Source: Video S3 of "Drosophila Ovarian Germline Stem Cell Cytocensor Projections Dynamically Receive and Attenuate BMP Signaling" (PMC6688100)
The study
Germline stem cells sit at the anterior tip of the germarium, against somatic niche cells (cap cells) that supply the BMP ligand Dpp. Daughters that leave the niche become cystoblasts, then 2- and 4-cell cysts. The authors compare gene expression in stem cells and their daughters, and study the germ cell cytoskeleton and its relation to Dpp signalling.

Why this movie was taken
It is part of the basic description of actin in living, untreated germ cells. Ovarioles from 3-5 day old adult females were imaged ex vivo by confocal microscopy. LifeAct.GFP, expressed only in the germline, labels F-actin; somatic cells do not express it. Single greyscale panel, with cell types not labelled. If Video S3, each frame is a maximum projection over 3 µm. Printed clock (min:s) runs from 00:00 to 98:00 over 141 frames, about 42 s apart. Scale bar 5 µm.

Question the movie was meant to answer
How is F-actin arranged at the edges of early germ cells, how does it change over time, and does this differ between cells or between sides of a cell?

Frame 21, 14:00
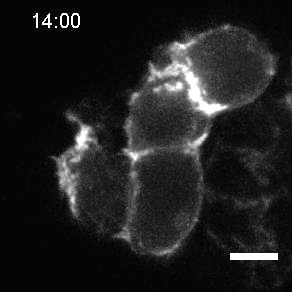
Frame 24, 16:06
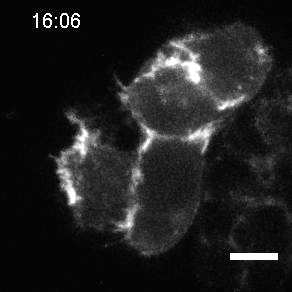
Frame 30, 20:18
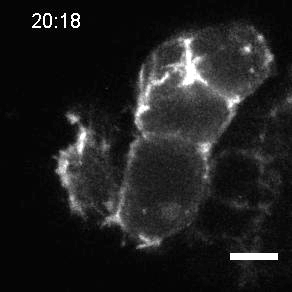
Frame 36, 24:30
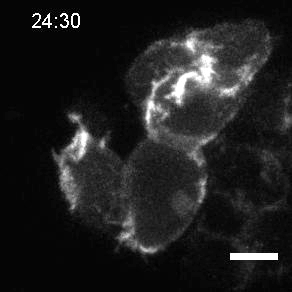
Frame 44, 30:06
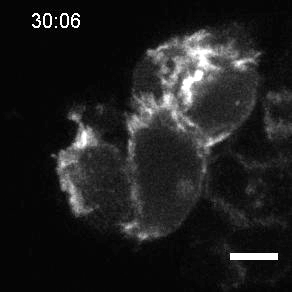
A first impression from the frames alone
Different cells repeatedly send processes across the same gap toward the stem cell's extension. A fine process points across this gap from the middle cell at 08:24, and a straight one from the corner of the third and large cells at 37:48. Spiky actin narrows the gap at 58:48-61:36. A curved strand crosses it at 92:24, and an actin bundle spans it around 95:12 before shortening by 97:18. The process owner changes while the target region stays the same. Daughters may be drawn toward a niche-end landmark, or may probe the same adhesive surface. The dark gap is probably occupied by an unlabelled somatic cell or by the dim second germ cell, so direct contact is not established.

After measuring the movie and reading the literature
Germ cell spikes cross a gap, not aimed
In one fly ovary film, cells that have left the stem cell niche poke short-lived actin spikes into a gap beside a stem cell, but the spikes show no measurable aim at the stem cell's extension, and a second film of the same tissue shows another stem cell occupying that gap at a nearby depth.

In the fly ovary, germline stem cells sit on niche cells and their daughters move away. The first reader saw actin processes from different daughters cross one gap toward a hooked extension of the stem cell, and suggested attraction to a landmark.

What cannot be tested here comes first. There is no z-stack, so contact and ownership stay open, and no independent movie has a comparable gap (0 of 3). An automatic test for closure of the gap failed on the clearest visible case and is discarded.

The processes are real. In all 141 frames, viewed enlarged, I counted by eye about four episodes in which a daughter's process reaches most of the way across. Only one gives a measured continuous strand, at 96:36, and it is thin with a free end 42 s later. Some listed events differ from the description: the 37:48 spike stays on its own side, and several lines in the gap belong to the stem cell itself. The gap is entered from both sides.

Aim is not supported. Of 44 detections, 19 point within 30 degrees of the hook tip, and alignment is no better than after shuffling directions among positions; simulated aimed processes passed every time. Merged into 31 events, 14 lie within 30 degrees, again no better than shuffled. Weak or occasional attraction is not excluded. Against my reading, this edge has more processes than the sheath edges (3.15 against 0.5 per 100 um), though fewer than the lower notch at 5.4.

The strongest evidence is file mmc7: the same germarium at another depth, with the same clock and a correlation peak at zero lag. There a dim round germ cell fills the gap. The paper labels it GSC2 in Fig. 2C, and Fig. S3A shows the same germarium at two depths. The hook may be partly GSC2's niche-side edge, but its tip matches only loosely between depths, so this is inference.

The paper already reports that all early germ cells make transient actin projections, that stem cells make lateral ones, and that cystoblast projections start at any angle above 45 degrees, perhaps because stem cells block the niche. Fig. 6I marks lateral stem cell projections in another wild-type germarium. A 2025 paper finds cystoblast projections become longer and more niche-oriented when the niche is emptied.

I conclude, for this one germarium, that this is ordinary lateral probing beside a second stem cell lying mostly at another depth. Its cause is untested. What remains is two candidate episodes in which a daughter's process may meet a stem cell filament; I put that reading at 8%.

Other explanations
1. Daughters drawn to a niche-end landmark or adhesive surface: about 8%. For: frames 13 and 137-139; more processes here than on sheath edges. Against: no convergence (44 detections or 31 events), with full power for 25 deg scatter only; weaker or occasional attraction is not excluded. The source paper finds cystoblast projections at any angle above 45 deg.
2. Spanning lines are only sections of GSC2's cortex: about 15% for frame 139, low for the rest. For: the strand lies near the GSC1/GSC2 interface of mmc7 (interface peak 81). Against: it extends from a bright junction, has a free end at 140, and exceeds GSC2's upper cortex (24-28).
3. Gap occupied only by a somatic escort cell: unlikely as sole occupant, since GSC2 is seen there in mmc7; thin unlabelled extensions remain possible.
4. Drift, saturation or repeated frames: rejected for the processes. Projection overlap remains a real limit for contact.

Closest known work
PMC6688100 (opened): same movie and same projections; it measures where they start, not what they reach. PMC12415295 (opened in part): live germ cell cytonemes; GSC ones are more numerous, longer and more niche-polarised than cystoblast ones; cystoblast ones become longer and niche-oriented when the niche is emptied, which may reflect freed space. It tests orientation to the niche, not to a neighbouring stem cell. What is left as new: only possible brief tip meetings between a daughter's process and a stem cell filament, unproven. Abstracts only: PMC8897416 (muscle progenitor cytonemes), PMC9062081 and PMC6451344 (escort cell extensions, somatic).

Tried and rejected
First segmentation left dim cytoplasm outside the mask; replaced, though hole filling then hides processes that close the gap. The closed-pocket test failed its positive case and is discarded. My earlier statement that processes fan outwards is narrowed to no convergence, because merging repeats makes it borderline. Per-frame matching of mmc7 was weak (14% within 2 frames), so identity rests on the lag-0 peaks, clock, layout and Figs 2C and S3A. Overlay panels in a check labelled mmc8 show mmc7. Five literature searches found no report of daughters targeting a stem cell extension.

